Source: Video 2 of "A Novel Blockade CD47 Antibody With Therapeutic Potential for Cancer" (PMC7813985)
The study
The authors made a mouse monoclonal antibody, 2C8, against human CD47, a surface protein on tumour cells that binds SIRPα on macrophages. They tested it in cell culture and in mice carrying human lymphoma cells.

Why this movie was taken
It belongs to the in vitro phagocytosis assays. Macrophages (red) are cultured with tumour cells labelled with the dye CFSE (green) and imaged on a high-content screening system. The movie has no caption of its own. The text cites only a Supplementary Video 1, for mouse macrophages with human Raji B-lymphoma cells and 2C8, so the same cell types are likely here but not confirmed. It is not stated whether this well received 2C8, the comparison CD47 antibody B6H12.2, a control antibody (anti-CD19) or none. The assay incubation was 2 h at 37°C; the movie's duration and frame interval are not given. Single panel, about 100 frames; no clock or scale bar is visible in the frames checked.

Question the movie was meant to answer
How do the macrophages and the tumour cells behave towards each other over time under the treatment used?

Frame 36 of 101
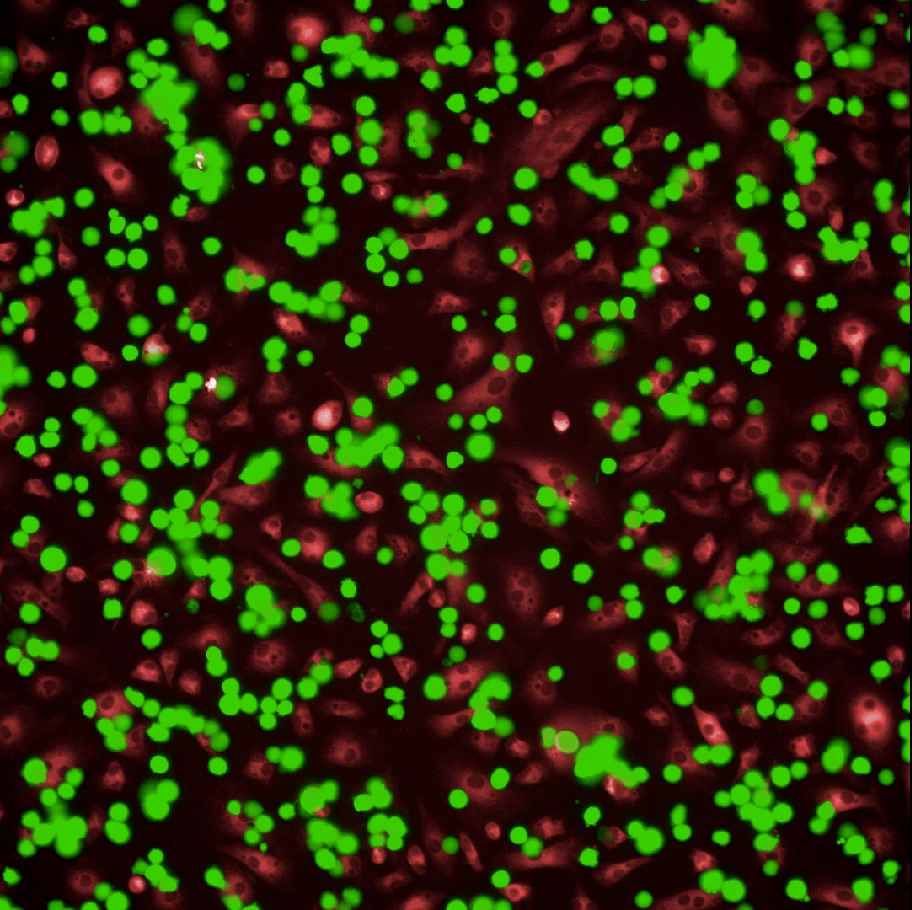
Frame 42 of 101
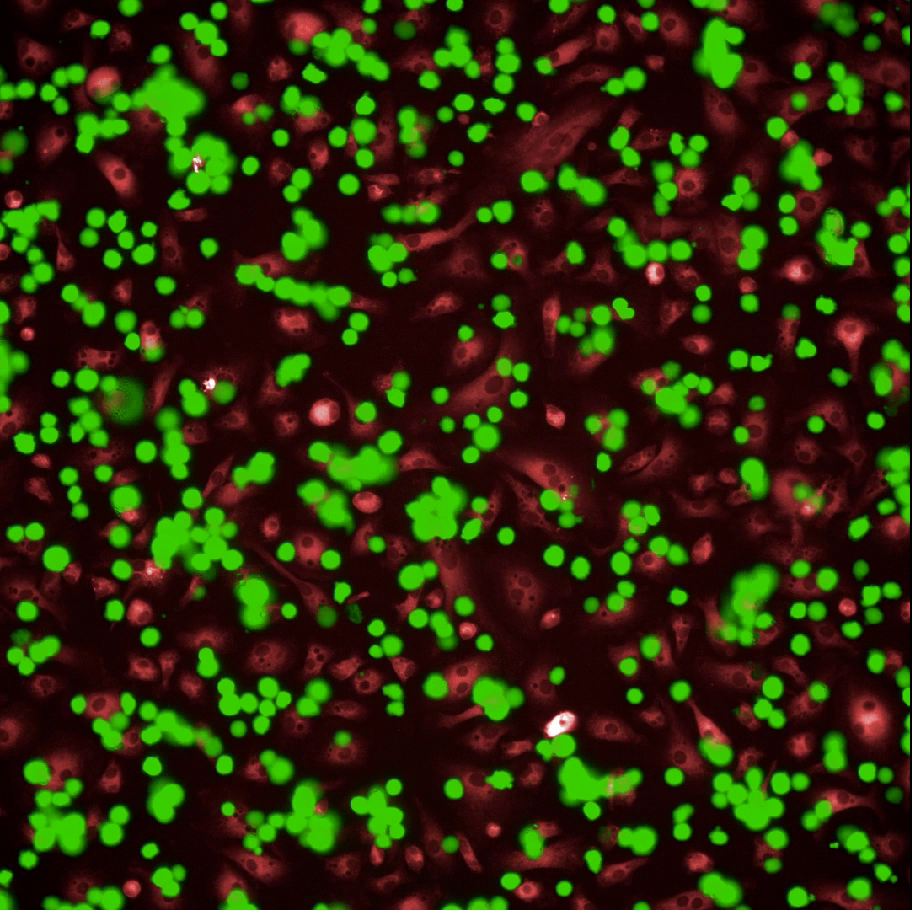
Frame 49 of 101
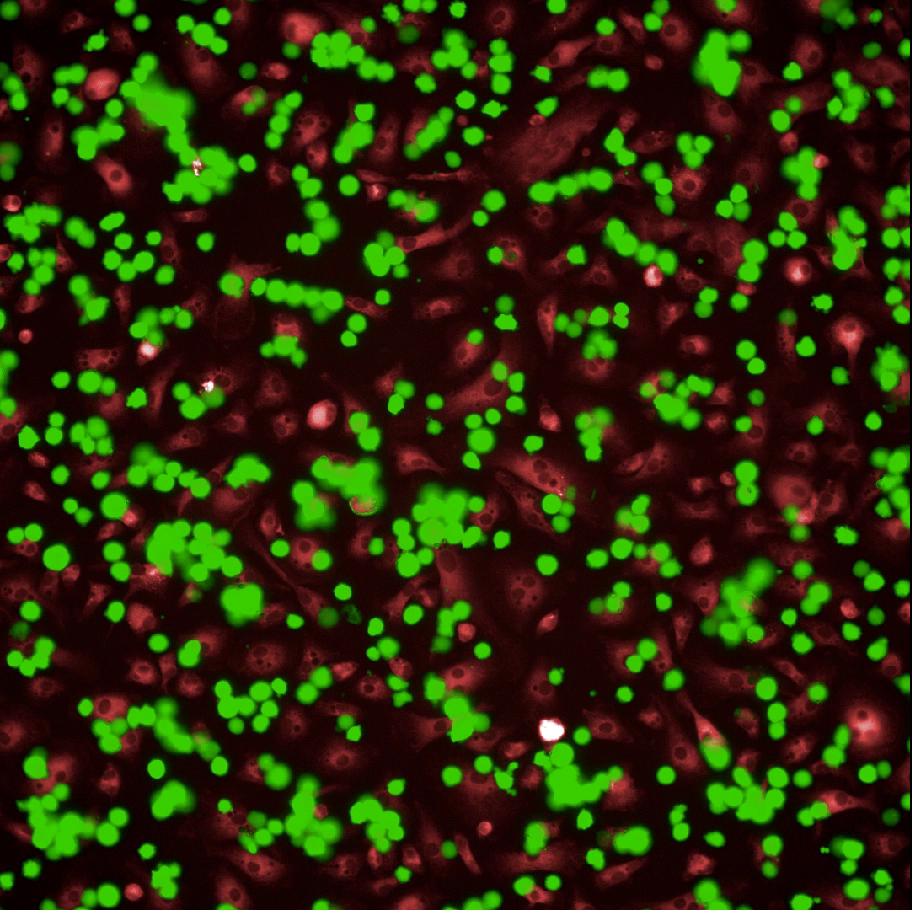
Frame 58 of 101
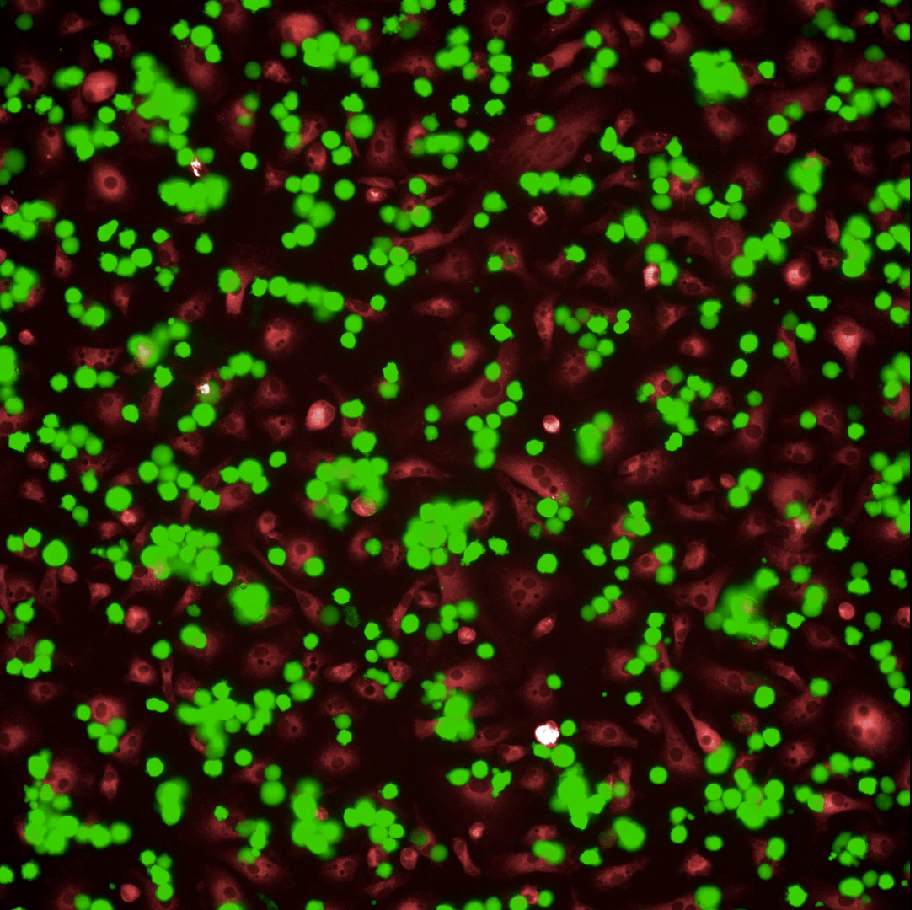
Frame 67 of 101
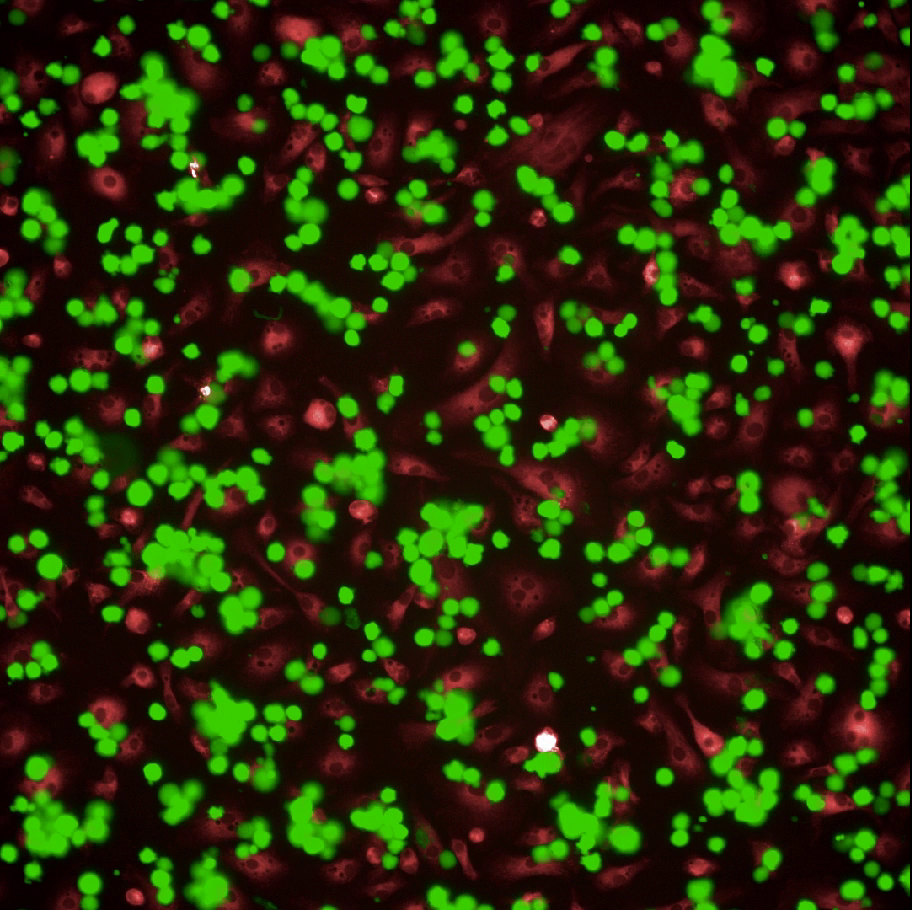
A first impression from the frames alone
A macrophage shuttles back and forth through a gap between tumour cells, then parks its nucleus in it. Seen: the cell sends a veil past the row (31-33), crosses (about 49-58), draws back (60-71), crosses again (74-80), then keeps its nucleus among flanking cells with cytoplasm on both sides to the end. The flanking cells stay bright and whole. Inference: two competing fronts on either side of a narrow gap may produce a polarity oscillation, with the nucleus switching sides. Repeated target contact may alternatively restart protrusion each time without committing to a cup. The background predicts eating or ignoring, not repeated passage.

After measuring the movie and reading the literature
Macrophage shuttles back and forth beneath a tumour cell
One immune cell in this movie moved its body and nucleus out, back and out again past an uneaten tumour cell lying on it, then stayed straddled under a small cluster; why it did so is untested.

The test that would explain this behaviour, flanked against isolated macrophages, cannot be done well here. Only eight macrophages in two movies were nearly free of tumour cells throughout; none reversed (0 of 8). That leans against purely spontaneous reversal but is too few to decide. The claim is therefore about one cell.

What is seen: one spread macrophage, followed in every frame, sends a veil past tumour cells at 29-35 and withdraws. Its body and nucleus then pass to the other side near frame 50, return near 59 and pass again near 72. From about 83 to 92 the nucleus sits among three tumour cells with cytoplasm on both sides; afterwards it is hidden. The nucleus moves about 25 px relative to the left tumour cell. The field drifts by about 8 px in y and 12 px in x over frames 27-97, in one direction in y after frame 37, so drift cannot produce the returns.

The first reading needs one correction. There is no fixed gap: in several passages the dark nucleus shows through a tumour cell's outline. The macrophage slides largely beneath a mobile tumour cell, so obstruction by a constriction is unlikely, though nuclear squeezing was not measured.

The cause is inferred. Each passage begins with a new veil and the body follows, with a small lead of one or two frames. This fits alternating fronts, but the areas on the two sides are not anticorrelated (r=0.11), and no cytoskeletal reporter was imaged. Whether tumour contact drives it is untested. Reversals seemed commoner where tumour cells were dense, but pasting green masks onto sparsely covered macrophages produced a similar or larger rise on its own (0.04 to 0.73 per cell). I discard that trend.

It is rare or unique here: 1 of 93 macrophages by a biased tracker, 0 of 75 in Video 1, and 1 of 7 viewed closely. At least one other apparent reverser is a tumour doublet moving over a still macrophage. Video 1 is an engulfing well; Video 2 looks like a control because its tumour cells remain, an inference.

The paper reports uptake rates and still images only. The nearest opened result is repeated reversal of macrophages between two opsonized microneedles (PMC13117700). What remains new is a single example beneath live, uneaten tumour cells: real, but ordinary in kind and low in weight.

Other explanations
(1) Contact with tumour cells repeatedly restarts protrusion without a cup (about 25%, may coexist). For: 0 of 8 nearly uncovered cells reversed; reversals per cell rose with coverage (0.05, 0.33, 0.29; Video 1 0.00, 0.07, 0.50). Against: pasting tumour-cell masks onto low-coverage tracks alone raised reversals from 0.04 to 0.73 (Video 2, 242 simulations) and 0.06 to 0.54 (Video 1, 323), enough to explain that rise, so the trend is not evidence. (2) Narrow gap obstructs the nucleus (about 8%). Against: nucleus passes partly beneath a mobile tumour cell; nuclear squeezing was not measured. (3) Drift, focus or two cells swapping (about 2%): one continuous cell, one-way drift much smaller than the path. (4) Tumour cells being pushed over a still macrophage (about 5%). This does occur: at about (207,640) a macrophage stays put while a tumour doublet moves over it. Against for the target: its nucleus travels 32 px in y in image coordinates and is visible through the tumour cell.

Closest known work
Nearest: PMC13117700 (opened): macrophages with opsonized microneedles on opposite sides reverse movement and reverse again with renewed extension, protrusion leading or accompanying migration. Same: repeated whole-cell reversal between two sides. Left as new: one example beneath live uneaten tumour cells with no placed antigen targets. PMC5436877 (opened in passages): melanoma cells with two lamellipodia in antiphase, modelled by Rac/Rho competition. PMC10014943 (opened in passages): CHO-K1 cells, polarity oscillations and directionality changes. PMC5617392 (opened in passages): time-lapse of macrophages with malignant B cells and CD47 antibody, engulfment outcome; no reversals in the passages read. Abstracts only: PMC9744438, PMC9674339 (microglial branch competition), PMC9376816 (nucleus passing slender obstacles).

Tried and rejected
Peak-linking tracker did not recover the target, so its counts are unusable. Mean-shift tracker gave the target 6 reversals over 62 px, but with a 39 px jump, above the 22 px limit used for the comparison cells; its count is not relied on. The mask-pasting control shows green cells alone create reversals, so all centroid population comparisons between covered and uncovered cells are withdrawn as evidence. The other high scorers viewed were not repeats: (775,125) mixes neighbours, (166,347) shows no clear passage, (207,640) is a doublet moving over a still cell, and two Video 1 cells are engulfing or mixed with neighbours. Area above and below is inflated in frames such as 53, 57 and 61-67 by threshold. No times in minutes: frame interval unknown.

